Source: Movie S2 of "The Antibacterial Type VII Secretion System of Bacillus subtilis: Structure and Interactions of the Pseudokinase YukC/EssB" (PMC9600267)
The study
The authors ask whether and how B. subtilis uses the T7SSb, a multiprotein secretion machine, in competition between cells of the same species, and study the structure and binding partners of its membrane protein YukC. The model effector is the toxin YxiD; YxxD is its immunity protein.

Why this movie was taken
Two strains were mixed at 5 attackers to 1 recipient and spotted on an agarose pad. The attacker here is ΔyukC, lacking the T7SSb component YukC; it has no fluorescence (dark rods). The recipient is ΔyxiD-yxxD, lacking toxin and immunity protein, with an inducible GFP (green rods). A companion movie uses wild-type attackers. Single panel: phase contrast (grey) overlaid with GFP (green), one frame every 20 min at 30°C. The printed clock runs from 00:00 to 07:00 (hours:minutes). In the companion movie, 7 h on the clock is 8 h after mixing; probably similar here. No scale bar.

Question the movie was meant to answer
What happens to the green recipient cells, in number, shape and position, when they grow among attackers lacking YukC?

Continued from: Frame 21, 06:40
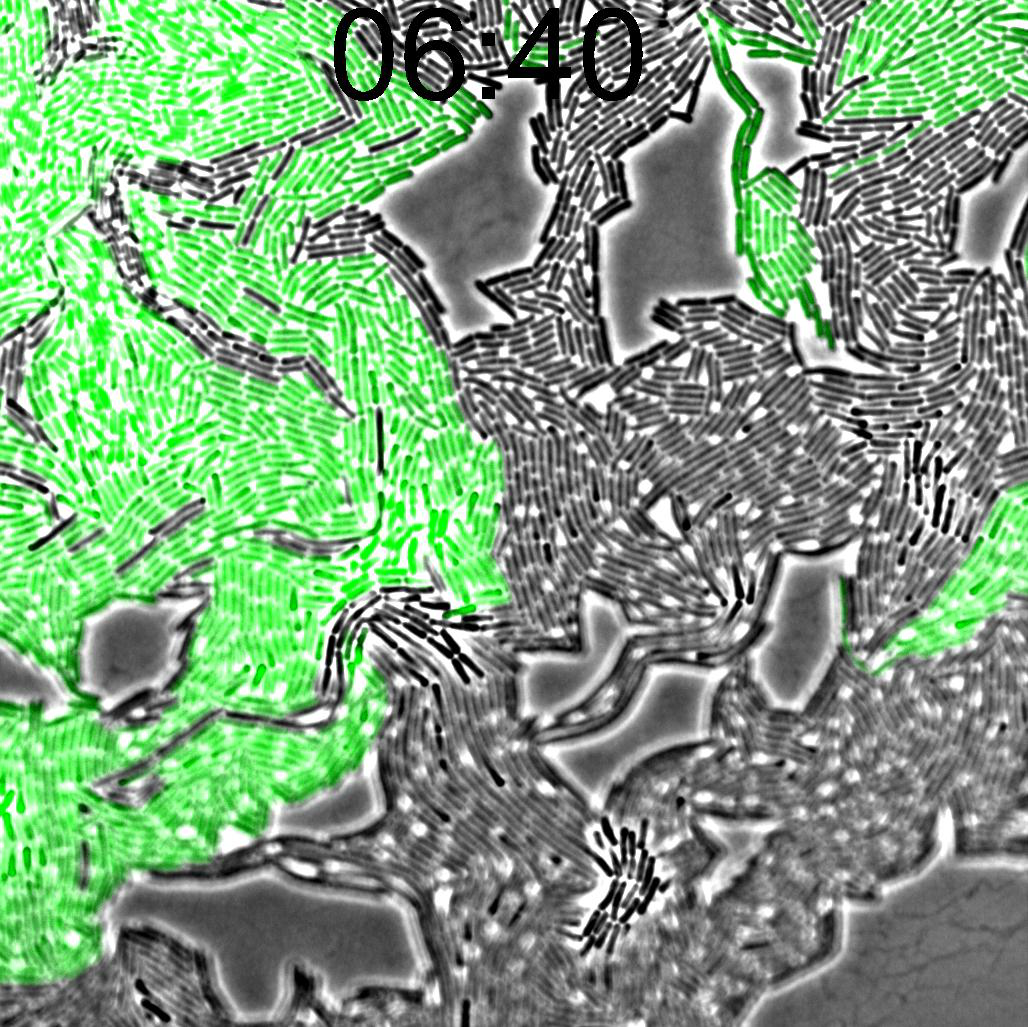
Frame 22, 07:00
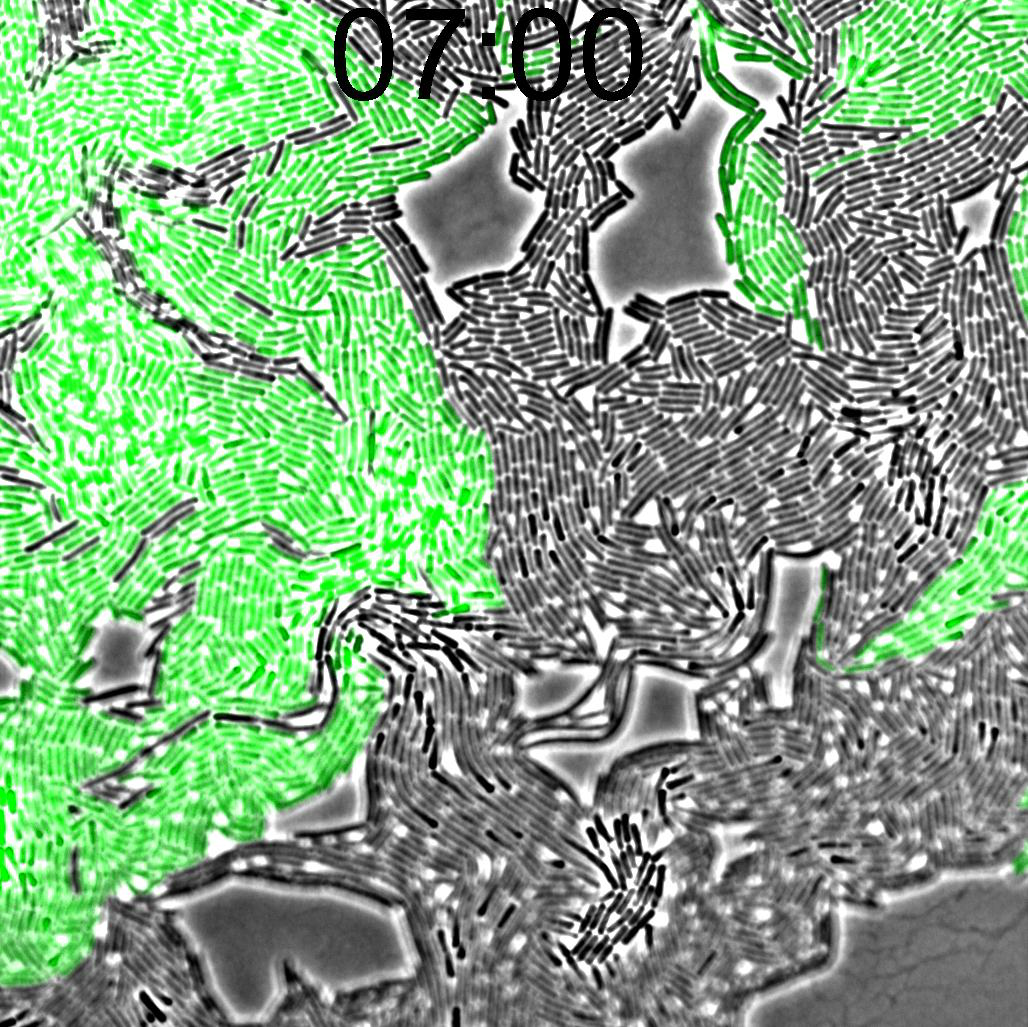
By the end of the movie, recipients are still growing against ΔyukC attackers, and space now limits both strains more visibly than any toxin effect. Open agar shrinks on nearly every side. The compact recipient patch widens and closes the gap to the attackers beside it, where its cells remain intact, GFP-positive rods. Even the single-file recipient chain, pushed into a narrowing slot by attackers, keeps its GFP; it kinks and seems to part at its bend, probably as a junction separates.

Attacker strands bridging the central gaps bend sharply and splay apart, probably because elongation compresses them end to end. Very dark cells extend beyond the earlier attacker patches and appear scattered through the monolayer, while bright, disordered recipient patches spread, consistent with more cells tilting or lifting out of plane.

Seven hours of recipient expansion without visible lysis or a cleared margin fits YxiD delivery needing YukC. The wild-type companion supports this: recipients enclosed by its attackers nearly stop multiplying after about 04:00, and some disappear after 06:00. The layouts differ, though, and recipients in large clonal patches touch few attackers, which protects susceptible cells in other work (PMC8321402). Weak, sublethal delivery cannot be excluded here.

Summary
In *B. subtilis*, the T7SSb exports toxins such as YxiD, whose toxic domain acts as a nuclease in other work (PMC12700104, PMC8321402); YxxD protects cells that make it. Here the attackers lack the YukC component and the recipients lack YxxD, so any successful delivery should harm the recipients.

At 00:00, about five recipient rods or chains lie among roughly twice as many attackers, some already touching. Both strains double in about 60 minutes at first and about 45–55 minutes by 02:00. From 02:00 to 04:00, elongation and separation turn chains into side-by-side stacks, so recipients form mostly clonal bands bordered by attackers. One attacker lineage separates late and buckles into loops. Recipient lineages begin to meet at 03:20, and by 05:40 they merge broadly and enclose attacker strands. From 06:00 to 07:00, open agar runs short, and very dark attackers and bright, disordered recipients appear, probably because compression tilts or lifts cells. Recipients keep their rod shape, with no visible lysis; their GFP dips early, then rises.

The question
Recipients multiply from a few rods into broad patches. The central lineage expands about 48-fold in area by 05:00, and recipients cover about a third of the field by 07:00, though some cells enter from outside. They stay intact, GFP-positive rods, shorter as chains divide and separate. They form clonal territories that merge, hold a long front against attackers and trap attacker strands. The 02:00, 04:00 and 05:40 frames show this best; overlap obscures single cells at 07:00.

The movie clearly answers what visibly happens to recipients beside ΔyukC attackers: they grow without visible killing. The wild-type companion makes the link to YukC. There, recipients also grow in the first hours, but lineages in contact with attackers expand only about 6- to 10-fold by 05:00, nearly stop, and some disappear after 06:00. Arrest without early lysis fits other work, where induced LXG toxins stop growth without drastic lysis and Δ*yukC* cells lose their advantage over susceptible strains (PMC8321402). Continued multiplication is therefore stronger evidence than intact shape, and the first two hours say little. Each movie is one field with its own layout; weak poisoning cannot be excluded, and neither gives a population-wide competitive ratio.

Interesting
1. One attacker lineage stays as smooth, looping chains (04:00) while its neighbours separate into short cells. Long chains are common in both strains of the companion, so culture state may matter as well as low SigD and autolysin activity. The difference is clear, the cause a guess. A *lytF* or *hag* reporter with a membrane dye would test it.

2. Very dark cells cluster where attacker bundles collided and bright recipients where lineages merged (07:00), suggesting that compression starts a second layer, as in *E. coli* under agarose (PMC4208374). I am fairly confident of crowding but less so of tilting; altered cell density is an alternative. Confocal z-stacks and pads of different stiffness could distinguish these.

3. An attacker strand enclosed by recipients, several rows wide at 05:40, is narrower by 07:00. Recipients may stretch or cover it, or its cells may grow slowly; killing by recipients is possible but unsupported. The thinning looks real, the cause is uncertain. Labelling attackers with a second fluorophore, tracking them in three dimensions and using T7SSb-deficient recipients would separate these explanations.

